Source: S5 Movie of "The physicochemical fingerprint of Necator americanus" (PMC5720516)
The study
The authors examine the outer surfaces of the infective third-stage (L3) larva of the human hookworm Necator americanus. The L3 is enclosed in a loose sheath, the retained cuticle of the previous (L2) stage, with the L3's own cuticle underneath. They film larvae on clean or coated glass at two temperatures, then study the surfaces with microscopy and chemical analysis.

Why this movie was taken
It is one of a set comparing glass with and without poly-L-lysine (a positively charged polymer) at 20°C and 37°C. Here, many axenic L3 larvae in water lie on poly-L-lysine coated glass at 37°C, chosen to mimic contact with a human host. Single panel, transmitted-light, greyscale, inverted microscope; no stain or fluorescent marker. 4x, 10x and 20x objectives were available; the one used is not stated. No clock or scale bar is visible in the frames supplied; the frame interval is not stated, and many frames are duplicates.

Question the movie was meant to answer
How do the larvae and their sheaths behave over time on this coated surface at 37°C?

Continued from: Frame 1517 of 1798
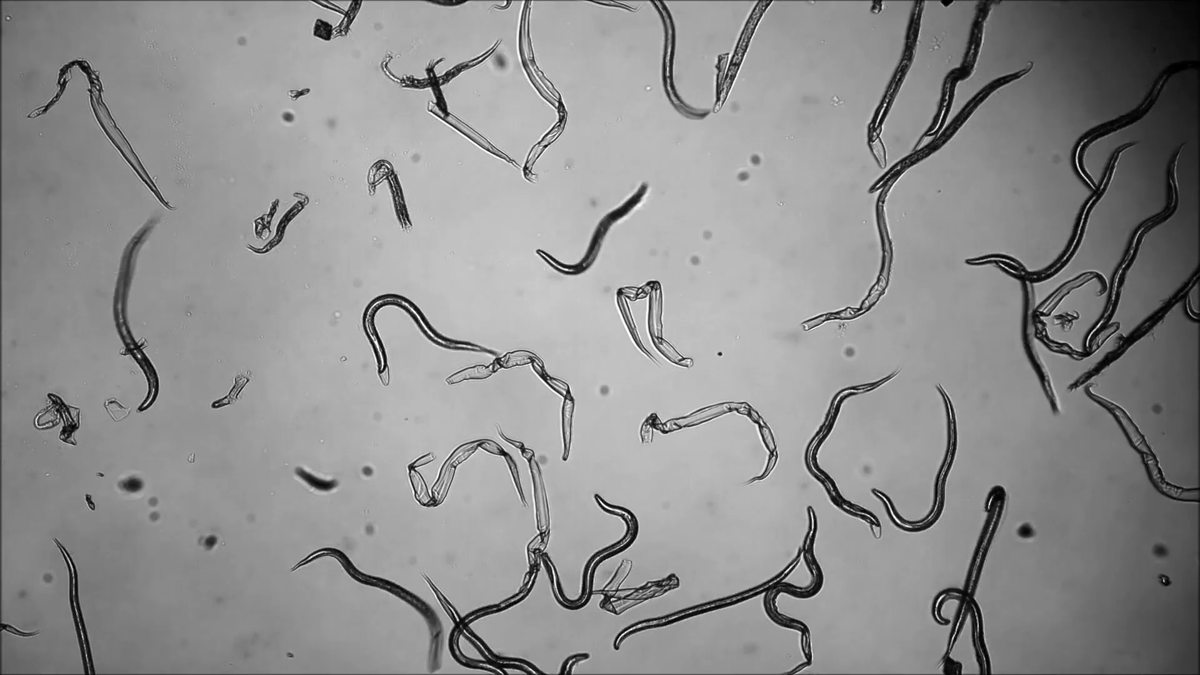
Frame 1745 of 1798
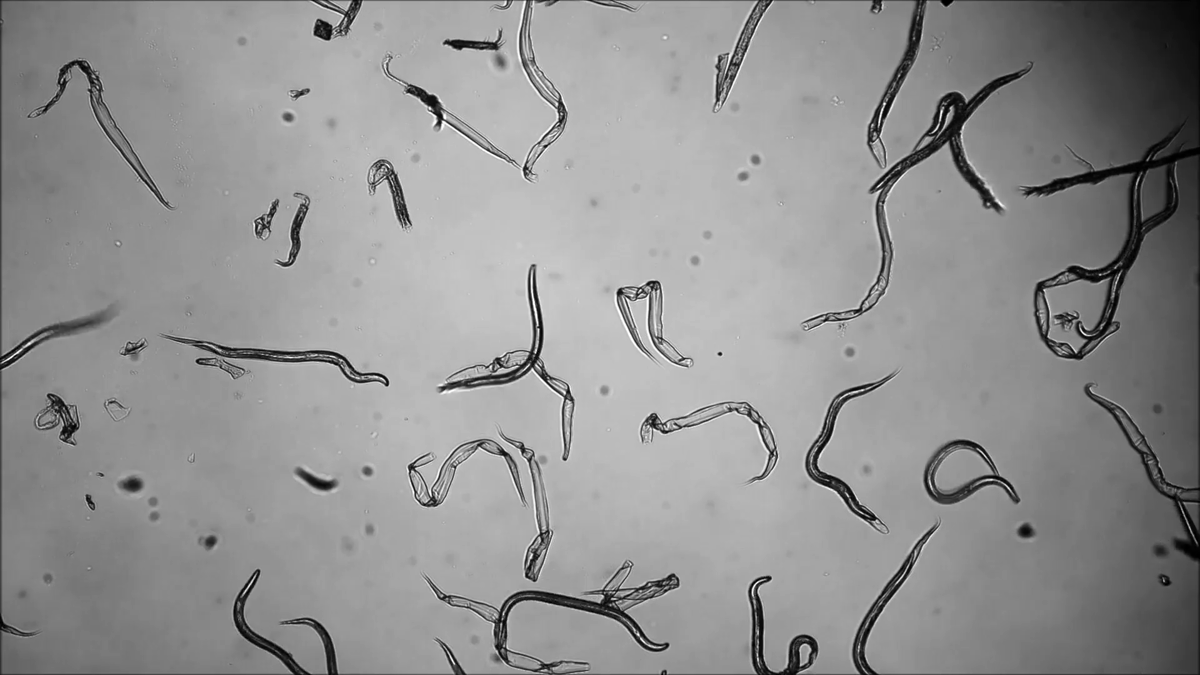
The larvae's pulling empties two more sheaths at lower centre. At the mouth of the long clear tube beside the arched sheath, two larvae pull side by side. One, held there only by its narrow tail, lets go first. The other, still inside, draws the sheath out nearly straight, then slips free, and the released mouth recoils into a crumpled, open fold. Recoil shows that the dead cuticle was under tension and is elastic. Just below, a dark body withdraws from a pointed, clear sheath that ends up as a long empty shell.

Left of centre, a larva loses its clear cap during a fast, blurred swing, probably because its head slides forward to fill the sheath. Its front end stays at one spot while its narrow tail sweeps widely, so this animal is anchored by the head end. Its thrust cannot pull it out of a sheath held there.

At right, larvae pull the rounded kinked tube into an angular loop, so sheaths stay flexible while held. The frayed rod swings unbent, and loose pieces at upper left shift, but most long shells have not moved. Clean tubes and mobile larvae now coexist, consistent with patchy adhesion that favours the sheath.

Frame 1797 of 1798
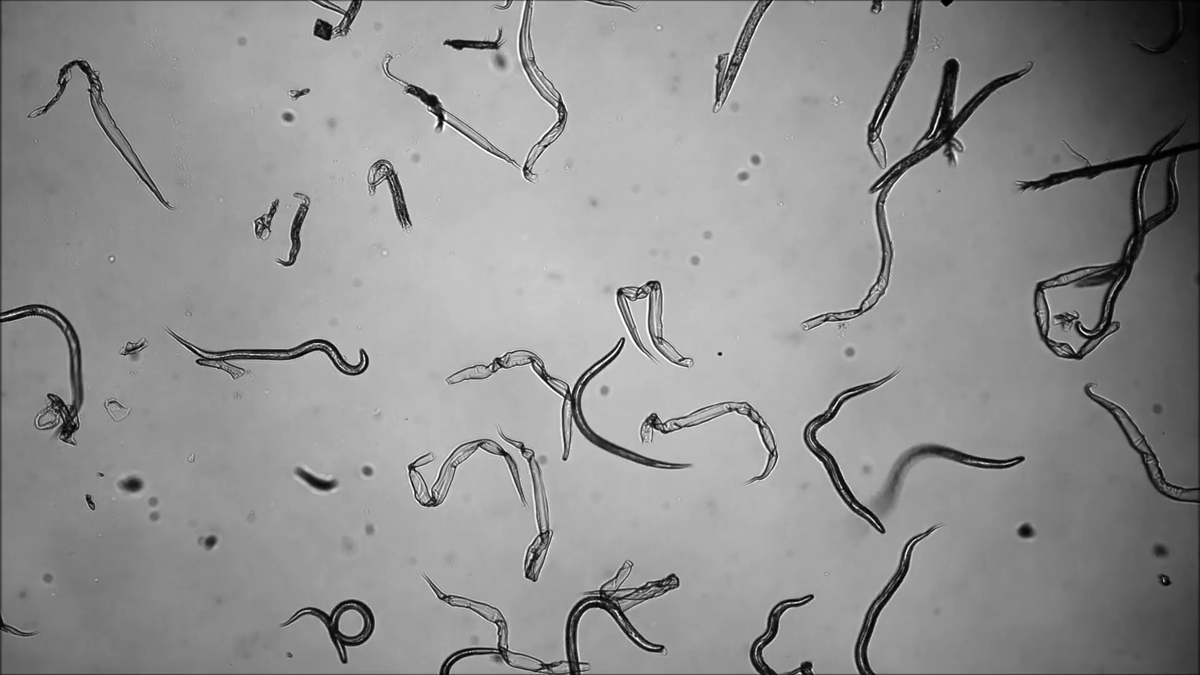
The larvae finish the movie still vigorous, moving among cast sheaths that stay fixed, and I see no new complete exsheathment. In the centre, a larva with no obvious sheath leaves one empty tube, curls beside a second, then strokes back across the first. It repeatedly touches sheaths without being caught, and none of them shifts. At right, the coiled larva opens and swims to its tethered neighbour.

That neighbour barely changes posture, yet its rounded clear cap is no longer evident while its opposite tip holds. The body has probably slid forward again into the cap, supporting reversible sliding. Left of centre, the larva fixed by its front end swings its narrow tail upright and back, and its front end finally begins to curl.

Overall, a sheath held at its pointed tail tip both restrains the larva and resists its pull, so sustained head-first thrust can slide the body out. Electrostatic adhesion to poly-L-lysine is a likely cause, but warmth probably contributes to the activity, and this movie alone cannot separate them.

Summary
Each hookworm L3 bends a pressurised body by muscle contraction inside a loose, dead L2 cuticle. When the pointed tail tip of that sheath holds to the glass, the larva can only pivot, but the held sheath also resists being dragged, so sustained head-first thrust can slide the body out. Only frame numbers give timing. At frame 1 the population was mixed, with many sheathed larvae and a few cast pieces. A first exsheathment, in the centre, was complete soon after frame 153. Clear releases followed left of centre (about 337), at the upper centre (about 574), above the central tube (about 631), at lower centre (about 703) and in the arched sheath (about 739). Later ones came at the right edge (by 1240), below the upper-right knot (about 1468) and twice at lower centre (about 1618 and 1678). The left-edge larva, long caught, was snagged on a cast sheath and simply escaped it. Some anchors failed without shedding, and some held to the end. At frame 1797 vigorous larvae moved among many empty, stationary sheaths.

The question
The movie answers its descriptive question clearly. On this surface at 37°C, larvae stay active, many sheaths become anchored, and about ten larvae pull free, leaving tubes fixed in place. Compare frame 253 with frames 589, 833 and 1797, where empty shells accumulate and hold position. Adhesion is patchy: some sheathed larvae travel, and crumpled pieces are dragged. Overlap and larvae entering or leaving keep the count approximate. The companion movies help with the cause. On uncoated glass at 37°C larvae swim freely, none of the frames examined shows a fixed shell, and a clear sheath piece is swept along with two larvae. On coated glass at 20°C several sheath tips are fixed but larvae are almost still, with about 97% overlap of larval outlines between successive sampled frames against about 65% here, and none of the frames examined shows a cast-off. The simplest reading is that the coating supplies the anchor and warmth the pull, though each condition is one movie with different larvae and crowding. That the sheath's charge does the binding is likely but not shown here.

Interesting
First, the place of attachment seems to matter. Where the anchor of an emptied sheath is visible, the pointed tail end holds and the opening lies at the other end, whereas larvae fixed by the clear front cap (from about frames 238 and 1546) only swept their tails. An anchor behind the animal lets head-first thrust work; one at the front does not. In other work N. americanus leaves its sheath while penetrating skin head-first, and many sheaths remain on the surface (PMC10676818), so skin may offer a similar hold. I am fairly confident of the pattern; adhesion mapping by atomic force microscopy along the sheath, with and without poly-L-lysine, would test why tips stick.

Second, sliding is often slow and sometimes reversible, then release is abrupt (frames 541, 589, 653), and at about 1678 the stretched sheath recoiled. Friction probably falls as less body remains inside, or the sheath mouth may grip the larva. High-speed tracking of body length inside the sheath, with force measurement, would help.

Third, exposed larvae mostly move on after touching glass and shells (frames 677, 733, 1797), but not always: one with no obvious sheath was held by its tail tip from about 832 to 979. The L3 cuticle may be less adhesive, or vigorous motion may prevent contact from maturing. My confidence is moderate, because identities blur in crossings. Compare immobilised, chemically exsheathed and sheathed larvae for detachment under flow.

